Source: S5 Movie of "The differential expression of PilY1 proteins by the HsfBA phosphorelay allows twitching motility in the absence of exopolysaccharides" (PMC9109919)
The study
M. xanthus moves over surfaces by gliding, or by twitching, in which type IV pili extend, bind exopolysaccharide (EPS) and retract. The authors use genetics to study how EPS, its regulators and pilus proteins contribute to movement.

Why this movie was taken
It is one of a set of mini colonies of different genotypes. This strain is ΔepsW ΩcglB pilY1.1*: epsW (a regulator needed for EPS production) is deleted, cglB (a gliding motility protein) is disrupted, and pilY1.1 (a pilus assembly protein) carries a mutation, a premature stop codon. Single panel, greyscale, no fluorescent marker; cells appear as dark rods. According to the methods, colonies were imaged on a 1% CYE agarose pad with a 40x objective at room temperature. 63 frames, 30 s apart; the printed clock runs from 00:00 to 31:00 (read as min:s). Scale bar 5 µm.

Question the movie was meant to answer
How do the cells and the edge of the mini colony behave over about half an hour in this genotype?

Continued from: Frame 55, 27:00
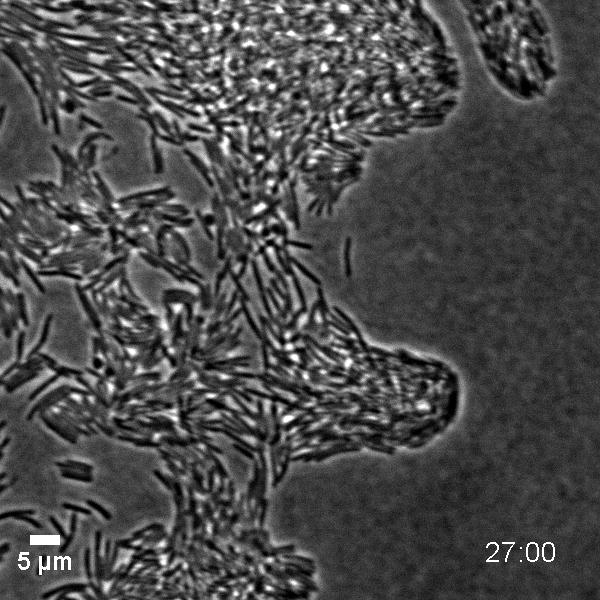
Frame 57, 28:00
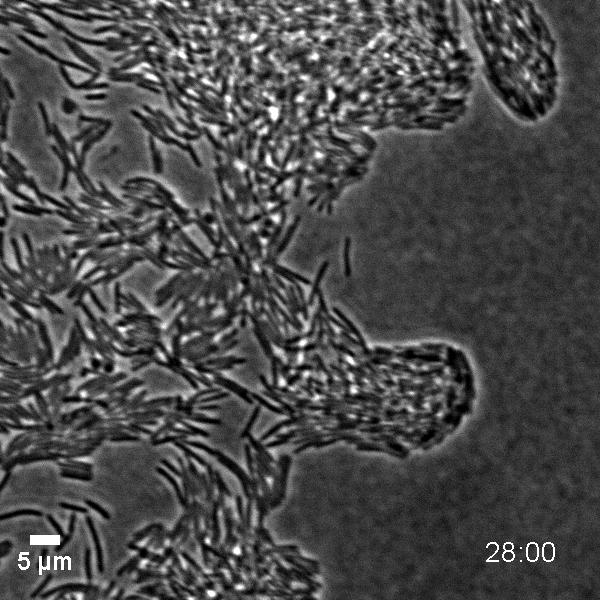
The colony is rebuilding the swarm's supply on one side while losing it on another. The block of cells at the swarm's rear extends back toward the colony by 27:30, and by 28:00 a dense, aligned band spans the bare agar. The neck's spaced rods pack together as a fan of pocket cells joins them. Meanwhile, the broad junction with the lower stream opens, leaving thin chains across bare agar; its cells splay and gather into a raft on the lower colony. Pili probably keep pulling cells toward competing neighbours, so connections move instead of lasting.

The swarm's tip gains nearly 3 µm at a fairly even pace while blunt, again showing that shape predicts speed poorly. The upper flank gains about 2 µm and almost meets the neighbouring swarm, which advances 3-4 µm.

The stranded shoulder cell stays still, as does a small block of two or three cells even when the new band reaches it, so contact alone does not quickly trigger movement.

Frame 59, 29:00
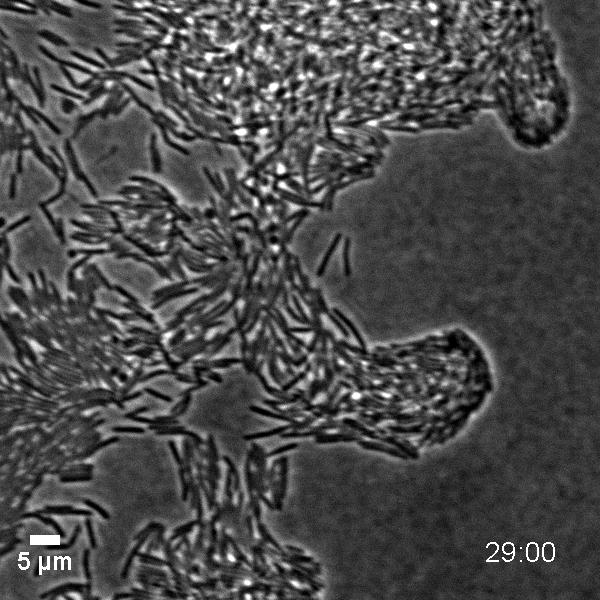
The colony reroutes its contact with the swarm. The thin chain to the swarm's lower rear breaks by 28:30, and the band behind it draws back, leaving scattered cells around bare agar. Meanwhile a broad, aligned stream pushes into the pocket, overruns a tightly curled bundle by 29:00 and meets the cells fanning from the neck. The junction with the lower colony shrinks to almost nothing. Despite this, the swarm's tip gains about 3 µm at an even pace, so uninterrupted supply is not needed for short advances.

The neighbouring swarm advances about 4 µm and fuses with the upper flank, probably through pilus contacts once they are close, though convergence alone could suffice.

A cell leaves the neck end-first toward the stranded one, moving about 3 µm by 28:30 and nearly 2 µm more by 29:00, when its trailing end is free of the group. Losing contact therefore does not stop it at once; a pilus already attached to the agar or to the stranded cell could keep drawing it forward. The stranded cell and small block stay still.

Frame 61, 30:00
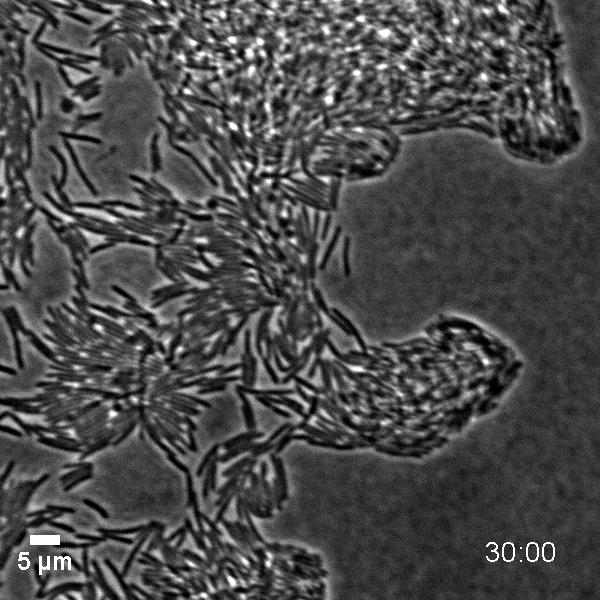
The colony is pulling its streams into separate radial groups while the swarm speeds up. The tip gains about 2 µm by 29:30 and nearly 3 µm more by 30:00, sharpening into a point. Pointing and speed rise together again, but blunt lobes advanced earlier, so shape is probably a by-product of how cells align.

In the pocket, the dense stream loses its broad tie to the lower-left colony and draws into an aster, with cells radiating from a shared centre. Poles there may be held by pili or surface material, although cells diverging toward competing neighbours could form the same pattern. A second fan packs into the neck, and the lower raft rebuilds a thin bridge to the swarm's rear, so that near-loss of contact was brief.

Near the neck, a loose bundle tightens into a smooth, oval raft, as mutual pulling would do. Neck cells now line up beside the stranded cell, which stays still. The small block merely turns as its neighbours withdraw.

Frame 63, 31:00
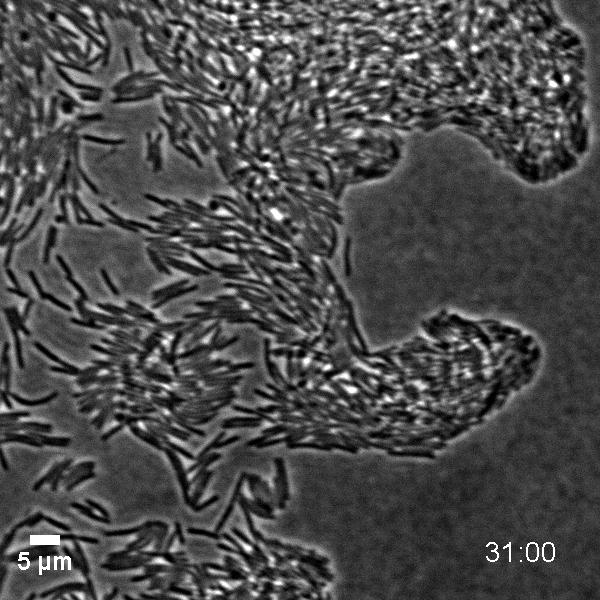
The colony keeps regrouping to the end, now feeding the swarm through its neck. Neck cells pack into a dense, slanting stream within a minute, and pocket cells fill the swarm's rear. The tip rounds yet gains about 2 µm in each half-minute, little slower than before, while the upper flank advances about 3 µm. The oval raft fuses with the sheet behind it, and the aster tightens, loses its orderly centre and draws away from the neck, so both were passing arrangements. The swarm's bridge to the lower raft breaks again.

Cells beside the stranded one slide into the neck by 30:30, but it stays still, so proximity does not rescue it; it may be inactive or have nothing its pili can hold.

Over the half hour, this genotype mostly moves in cohesive, reshuffling groups. Pilus retraction on neighbours and residual surface material remains the likeliest engine. Companion movies support this: a pilus-minus Ω*cglB* colony is motionless for five minutes, and the parental Δ*epsW* Ω*cglB* colony rearranges inside but hardly moves its edge in 31 min, so the *pilY1.1* mutation appears to restore spreading. How it does so the movie cannot show.

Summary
*M. xanthus* cells in this strain spread mainly as cohesive, reshuffling groups. Pili normally extend, attach and retract; with CglB disrupted and EPS expected to be low, retraction on neighbours and residual surface material is the likeliest engine, though the movie shows no pili. From a ragged, closed margin at 00:00, rafts advanced at about 2-2.5 µm/min by 04:00, too fast for growth. Cells streamed into an upper finger, which ran along the rim at 6-7 µm/min by 12:00-14:30, absorbed a slower raft and split into two lobes by 16:30. Streams then tied colony, swarm and lower raft into a network around bare agar (20:00-21:30). There the swarm's front stalled until about 23:00, then resumed from its former outer flank as a finger pointing away from the colony (23:30-26:00), while its links to the colony repeatedly broke and re-formed. A neighbouring swarm fused with the upper flank by 29:00, and both fronts were still advancing at 31:00. Agar opening behind them shows redistribution rather than uniform expansion.

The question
The movie answers the descriptive question clearly. The edge changes from a ragged rim (00:00) to lobes and fingers tens of micrometres farther out (16:30, 26:00, 31:00), although a neighbouring swarm contributes to the final upper flank. Cells move in groups that merge, split and exchange members, while many separated cells stall; the shoulder cell shifts less than 2 µm from 21:30 to 31:00. A short lone cell travelled about 4 µm by 23:30, so stalling is not absolute.

Companion movies narrow the mechanism. The parental Δ*epsW* Ω*cglB* edge gains at most about 2 µm in 31 min although cells inside rearrange, so the *pilY1.1* mutation appears to be what restores spreading; a *pilW1* mutant, altered in the same minor-pilin set, spreads similarly. A Δ*pilA* Ω*cglB* colony and its isolated cells are motionless for five minutes, which makes residual gliding unlikely, although that movie is short and keeps *epsW*. In other work, pilus set 1 or set 3 alone supports twitching (PMC7541494), so set 3 probably builds the pili here, perhaps with a tip that needs less EPS. This movie cannot test that.

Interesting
1. Separated cells often stall beside moving groups, sometimes even after contact. Lone gliding-defective cells with normal EPS do not move on agar either (PMC3016331), so this may be ordinary pilus-driven group movement rather than a peculiarity of the genotype; lack of anchors or inactivity also fit. The stalling is clear, the cause uncertain. Test: label pili and EPS, add purified EPS, and check viability and membrane potential.

2. Lobes of one swarm advance at different rates (16:30-19:00), and both blunt and pointed fronts move. Pilus polarity inside the group may set speed more than size, shape or supply. Confidence is moderate for the uneven advance, low for polarity. Test: track sparsely labelled cells carrying a fluorescent pilus-polarity marker, with traction-force imaging.

3. Round, dark bodies lie among the cells from 00:00 and cluster at the neck (26:00). Most are 1.5-2 µm across against about 0.7 µm for the rods, and one stays put from 21:30 to 31:00 while cells stream past. Rounded or damaged cells are likely; upright rods are possible, since EPS-deficient cells stand up more often in methylcellulose (PMC4731782). Confidence is low. Test: three-dimensional membrane imaging with a viability dye.

